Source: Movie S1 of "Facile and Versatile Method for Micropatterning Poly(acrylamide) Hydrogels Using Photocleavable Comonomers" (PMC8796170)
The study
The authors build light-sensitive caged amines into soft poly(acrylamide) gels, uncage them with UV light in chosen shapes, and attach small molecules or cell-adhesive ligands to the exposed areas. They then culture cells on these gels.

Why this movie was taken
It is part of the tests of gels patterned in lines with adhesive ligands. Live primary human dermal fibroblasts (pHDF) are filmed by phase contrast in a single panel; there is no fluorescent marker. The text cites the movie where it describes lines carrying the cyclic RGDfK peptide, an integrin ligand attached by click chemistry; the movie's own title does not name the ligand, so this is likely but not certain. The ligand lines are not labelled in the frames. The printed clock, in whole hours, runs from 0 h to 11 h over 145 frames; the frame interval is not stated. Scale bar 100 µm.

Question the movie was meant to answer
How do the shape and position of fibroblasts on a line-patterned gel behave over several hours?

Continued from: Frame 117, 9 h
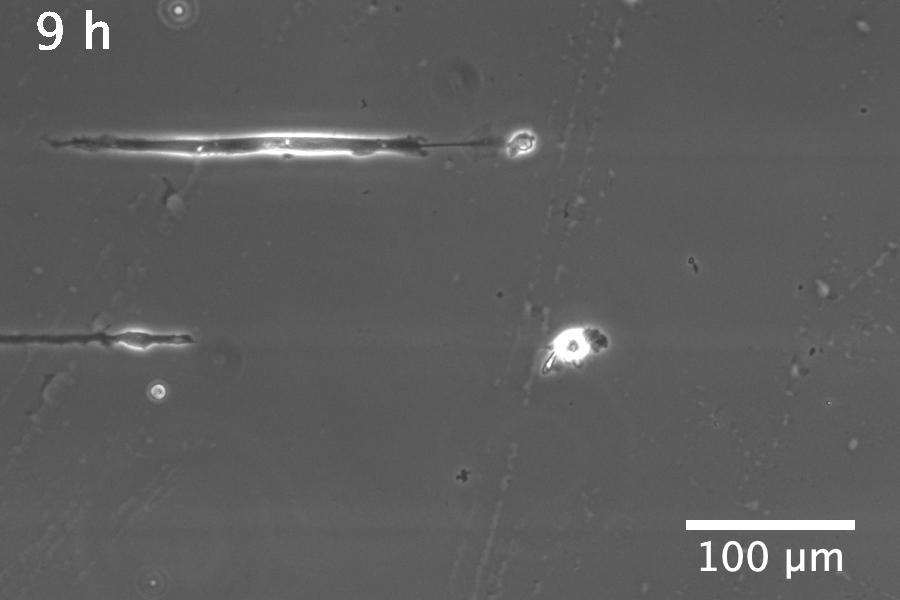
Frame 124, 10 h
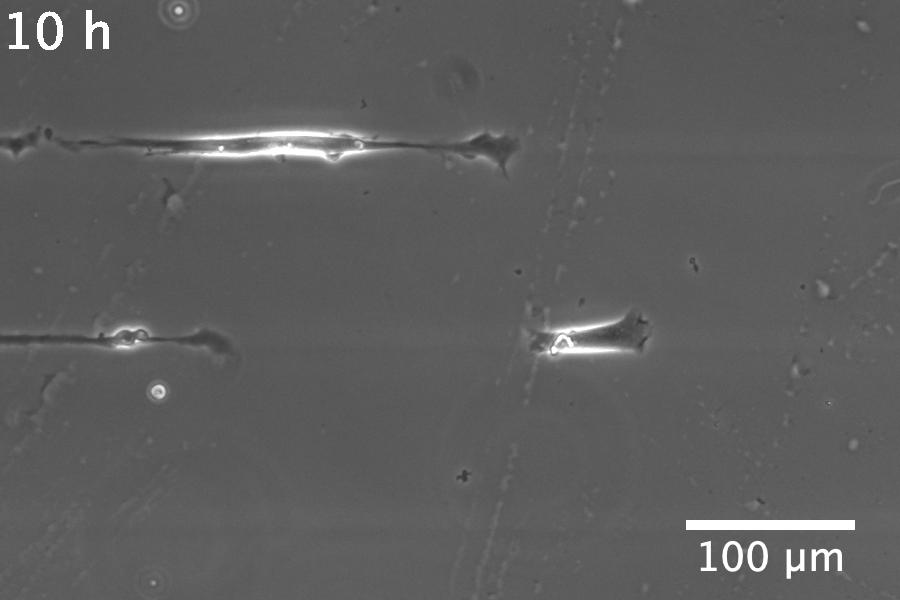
The middle fibroblast has re-spread from a sphere for the second time without cleaving, so these roundings are very probably adhesion failures rather than mitosis. It lengthened from its far side first, where the ragged margin opened into a front over 25 µm wide, and then put a small foot toward the third cell, reaching about 75 µm. The broad front gives it a wedge shape pointing away from that cell, so it may step further that way.

The upper fibroblast refilled the thread to its stranded bead and absorbed it into a splayed front, but that front crumpled, ending about 55 µm short of the bead's earlier reach, before regrowing roughly 40 µm. Reabsorption did not secure the grip.

A lobed process, probably a fourth fibroblast's, has entered along the upper line and now nearly meets that cell's thinned, slightly withdrawn opposite end. Contact-inhibited retraction is possible, but touch is not resolved.

The third fibroblast sent a thin fan about 25 µm forward while its older swelling stayed behind, rounded: the same leapfrog pattern.

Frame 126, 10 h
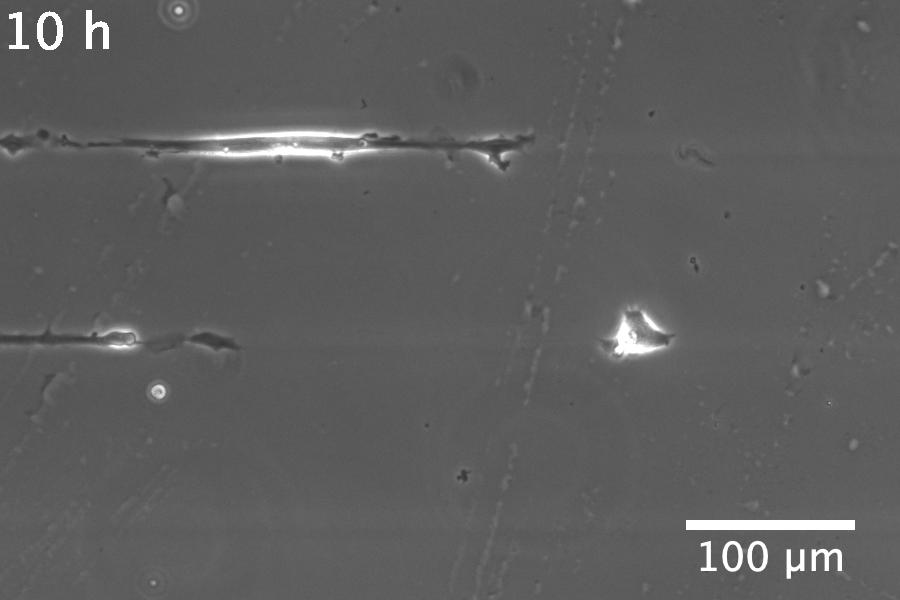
The middle fibroblast has again let go at the end facing the third cell, completing the step its broad front suggested. Within one frame step that end recoiled about 50 µm, gathering the cell into a ball over its old far end; by the next it had re-spread to about 45 µm, reaching some 15 µm beyond its previous limit. A third rounding without cleavage again fits contraction outpacing weak adhesion. The cell now forms a triangle, with two tips along the line and a blunt, ragged apex off it, probably an attempt to spread sideways.

The upper fibroblast's splayed front has sorted into an on-axis process, advanced about 10 µm, and a contracted off-axis spur, as expected if grip is better on the line. At its opposite end the fourth process advanced a few micrometres into near contact, and the swelling at that end moved about 10 µm away from it. This is what contact-inhibited retraction predicts, but the end was already withdrawing and touch is not resolved.

The third fibroblast's older swelling rounded and slipped back about 6 µm while its front thickened into a dark patch joined by a thin, pale sheet; this leapfrog is not yet consolidated.

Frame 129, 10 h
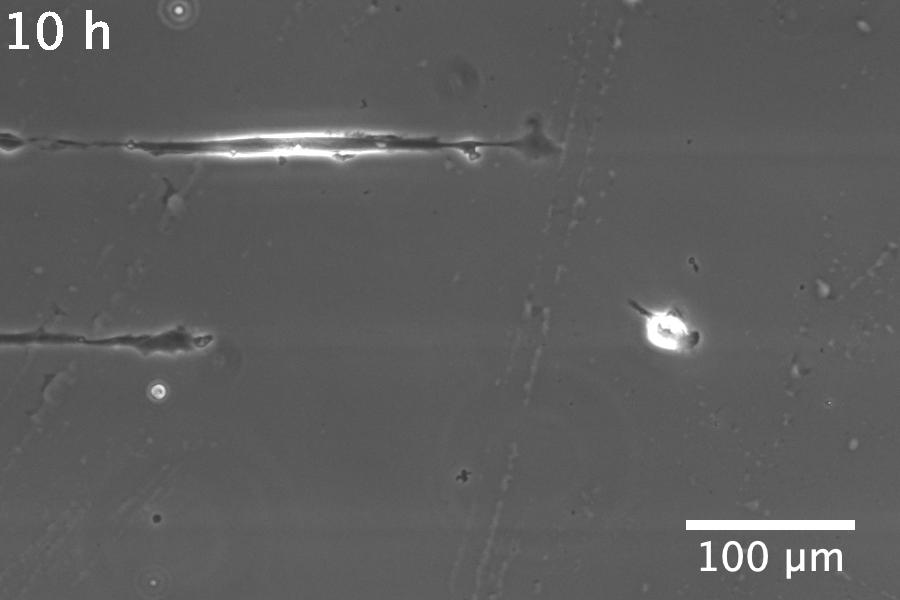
The middle fibroblast has completed another spread-and-recoil step, so its contraction still outpaces its grip at the end facing the third cell. It first lengthened along the line to about 65 µm, then within one frame step that end recoiled nearly 40 µm onto the held opposite end, rounding the cell and moving its body about 20 µm farther away. The off-axis apex narrowed and now trails as a dark strand, its tip still where the apex was, so this attachment outlasted the on-line end. It may grip stray ligand or cell-deposited material, or be a retraction fibre; no mark was visible on the gel there beforehand.

The third fibroblast's tip stayed over 200 µm away. Its leapfrog did consolidate: the older swelling emptied as a thick, lobed front formed ahead, probably by cytoplasm flowing forward, while the tip gave up about 16 µm.

The upper fibroblast began another leapfrog. A thin fan about 25 µm wide advanced some 17 µm on a narrow neck, while the old spur beaded and slipped back. Its opposite arm emptied as a swelling slid about 40 µm toward the body along a remaining thread, and the fourth process drew back about 10 µm and rounded. Withdrawal on both sides after the near meeting makes contact inhibition more plausible, though touch was never resolved.

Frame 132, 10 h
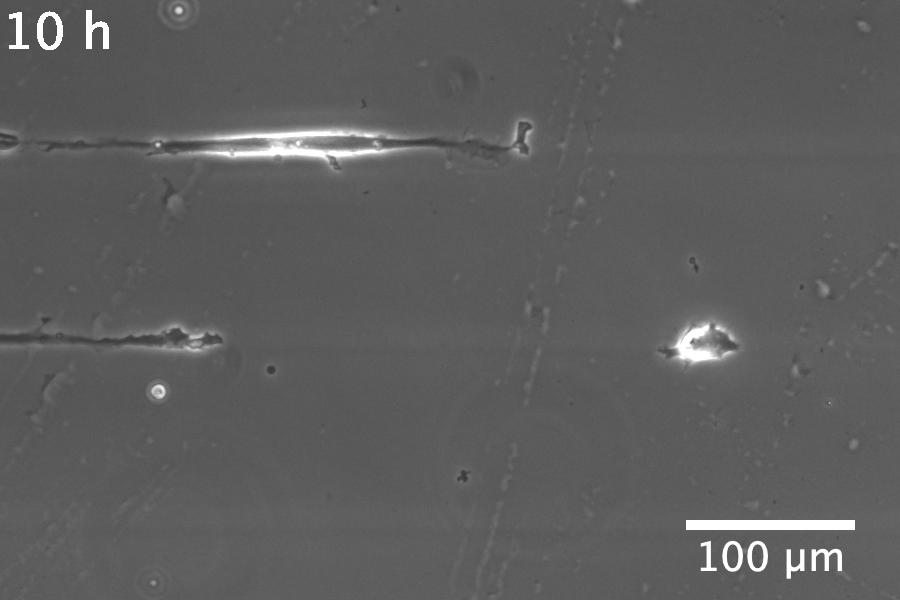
The middle fibroblast has completed another inchworm step, this time protruding first and releasing its rear last. Its far front advanced about 15 µm along the line and broadened into a ragged, flattened sheet while the off-axis strand stayed stretched, its tip fixed. In the last frame step the strand let go and the front gained about 8 µm more, leaving a compact cell about 50 µm long with a short on-axis tail. The body moved roughly 20 µm. The strand was therefore probably a real, tension-bearing rear attachment, though not a permanent one.

The upper fibroblast's leapfrog fan failed: it narrowed from its margins into a thin upright blade, then gathered into a bright-rimmed knob, losing about 18 µm. The neck behind took up the old spur and spread a thin sheet, so protrusion probably restarted nearer the body. The thick part of its opposite arm thinned back by some 15 µm, yet the thread toward the fourth process persists.

The third fibroblast gained only about 5 µm, then stalled.

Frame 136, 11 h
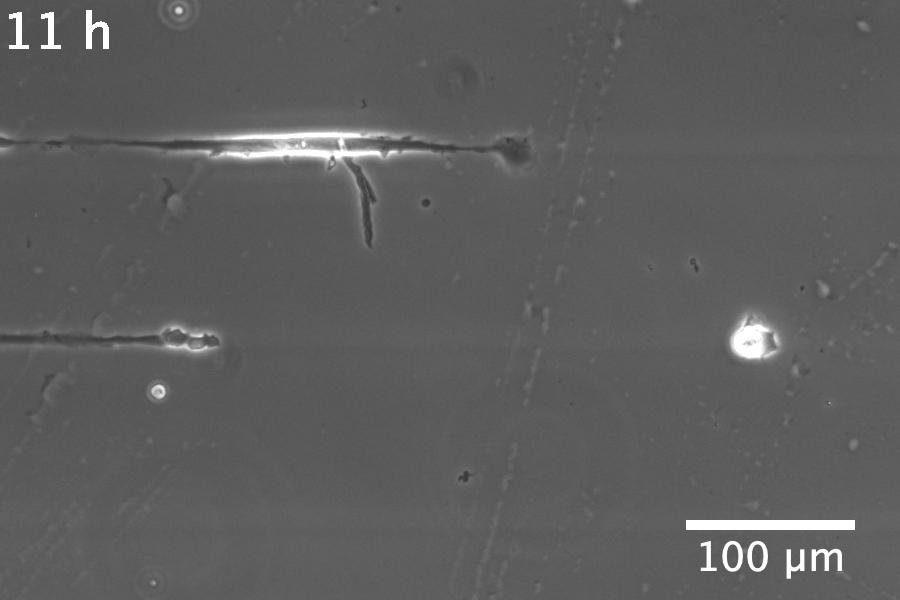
The middle fibroblast has completed another inchworm step, lengthening from both ends and then losing grip at its rear. Its far front advanced about 16 µm as the ragged sheet narrowed onto the line, while the tail widened into a small foot, bringing the cell to about 68 µm. In the last frame step that foot recoiled about 47 µm and the cell balled up, with its body now some 30 µm farther from the third cell. The foot's widening did not secure it; contraction probably overcame weak adhesions again.

The upper fibroblast failed and rebuilt its front without net gain. Its knob was drawn back about 12 µm into a forked front, then a round tip on a thin neck restored the reach and spread as a small fan. Its opposite arm first thickened and then slimmed slightly in the last step, while its thread looks continuous with the fourth process, so contact is likely, though still unresolved. The apparent new side branch is debris that drifted onto its flank.

The third fibroblast remained stalled, its swellings more rounded.

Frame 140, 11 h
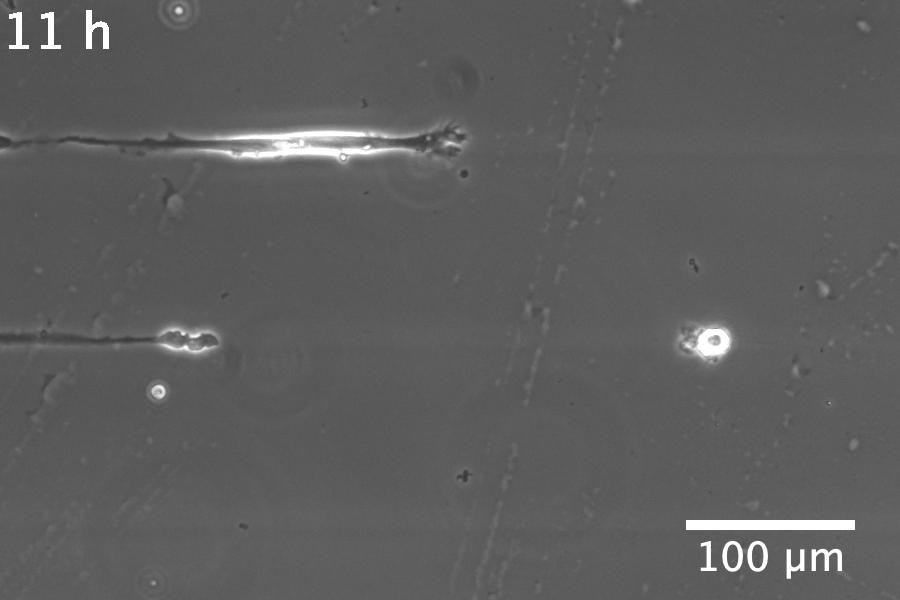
The middle fibroblast has reversed its stepping direction: it now grips better at the end facing the third cell and lets go at the other. It re-spread along the line from its ball to about 65 µm, drawing in the off-axis spur. In the last frame step the far end recoiled about 47 µm while the near end pushed on roughly 13 µm, leaving a bright sphere behind a ragged fringe. Its body moved about 23 µm back toward the third cell, so the earlier run was a phase of shuttling, not lasting avoidance. Contraction probably releases whichever end is more weakly attached.

The upper fibroblast's small fan again failed to hold. It narrowed, then the front withdrew stepwise by about 38 µm, splaying, forking and crumpling into short lobes while the central body barely moved. The opposite arm instead spread thin lobes along its thread and then thickened, so this end kept its hold near the fourth process as the front failed. The third fibroblast's tip stayed fixed as its shaft thinned and swellings rounded, perhaps weakening its grip.

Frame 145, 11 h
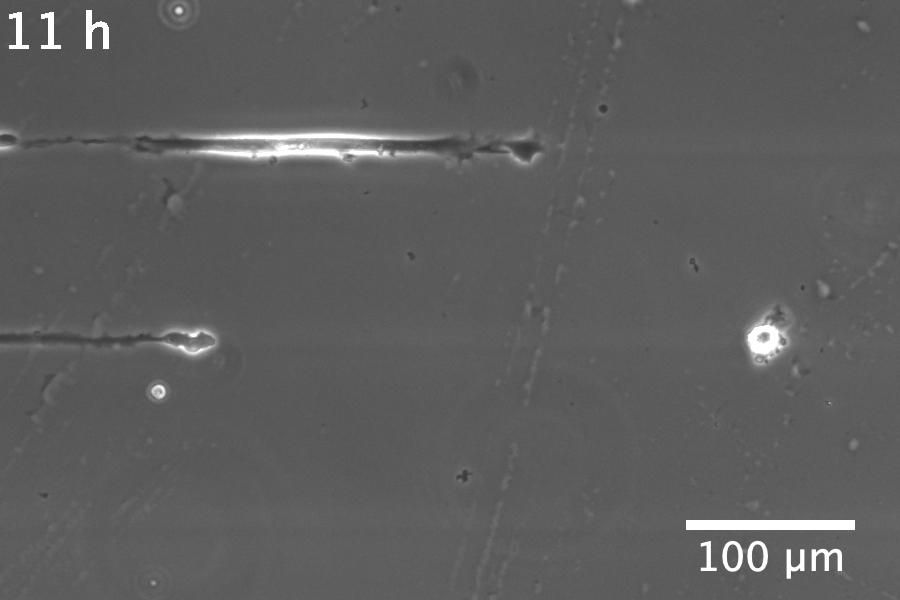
The middle fibroblast has completed one more spread-and-recoil cycle, this time stepping away from the third cell. Over four frame steps it re-spread smoothly along the line from its ball to about 73 µm. In the last step the end facing the third cell recoiled nearly 60 µm while the far end gained about 10 µm, carrying the body some 30 µm. The better grip I inferred at the near end therefore lasted only one cycle. Slow spreading followed by sudden release fits tension building until the weaker end's adhesions fail. No cleavage followed.

The upper fibroblast rebuilt its front about 45 µm along the axis as its crumpled lobes resolved into one process. The advance then stalled, leaving a triangular foot on a thinning neck, a shape that has often preceded failure. Its body stayed put. The opposite arm thinned and then refilled without net gain, while its thread toward the fourth process grew finer. The third fibroblast's swellings merged without advance.

The movie thus ends with cells confined to their lines but unstable in length and position.

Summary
Fibroblasts on these lines balance actin-driven protrusion and integrin grip against contraction, largely along one axis. This machinery is known from other work; no molecules are labelled here. At 0 h two cells were spindles of about 105 µm. The upper cell stretched to about 250 µm by 2–3 h. At 3 h both cells lost grip at the same end and recoiled. The upper one rebuilt its front and reached about 380 µm by 6–8 h, then lost nearly 100 µm of front between 8 and 9 h. By 11 h its front had regained only about 40 µm of that, after several advances and failures. Its body had moved roughly 110 µm by 6 h and ended about 90 µm from its start. The lower cell shuttled, shortening and regrowing at either end and briefly balling up at about 5 h, with little net displacement until 9 h. After collapsing at 8 h it entered repeated cycles of spreading and sudden recoil, often to a sphere, and ended about 150 µm away along its line. A third fibroblast's process entered the lower line from about 5 h and probably a fourth's entered the upper line at the end of the 9 h period.

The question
The movie answers this clearly for position and shape in these two cells, but only partly in general. Both bodies stayed on their axes throughout (0, 3, 9, 10 and 11 h) while moving along them. Elongation was common but not stable: one cell became very long, while the other rounded at 5 h, 8 h and repeatedly from 9 to 11 h. Confinement of protrusions was looser: the upper cell's fans at 3 and 9 h and the lower cell's triangular form at 10 h reached off axis. The ligand is unlabelled, only two cells are followed throughout, and no unpatterned gel is shown, so the movie cannot attribute the guidance to RGDfK or separate weak ligand binding from high contractility.

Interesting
First, from 9 to 11 h the lower cell moved about 150 µm by spreading slowly and releasing one end within a single frame step, about 5 min by the printed clock. Weak adhesion yielding to myosin tension is likely (fairly confident), although cell stress could contribute. Other cells on one-dimensional lanes also show spread and moving states with oscillating ends, and stick-slip models of adhesion can produce them; traction measured at one end is, however, poorly correlated with the other, so pulling by the front need not be what frees the rear (PMC11062138). Blebbistatin, varied ligand density, traction force microscopy and a viability dye would test this.

Second, advancing fronts often leapfrogged: a thin fan formed beside or beyond an older swelling, which rounded into a bead (0, 2, 6, 9 and 10 h). The upper cell's early fronts and the third fibroblast's at 10 h consolidated; the upper cell's later ones usually failed. New adhesions may have to mature before cytoplasm moves forward (moderately confident); in rat fibroblasts filopodial adhesions matured only where the lamellipodium beside them cycled between protrusion and retraction, which needed myosin activity (PMC4167701). Live paxillin and actin reporters would show this.

Third, the lower cell's off-axis attachment near 10 h outlasted its on-line end and visibly stretched before releasing. No mark was visible on the gel there, unlike its 9 h spur, which formed at a scratch-like blemish. This could mean stray ligand, cell-deposited matrix or a retraction fibre (uncertain which). Labelling the ligand and staining fibronectin would distinguish these.

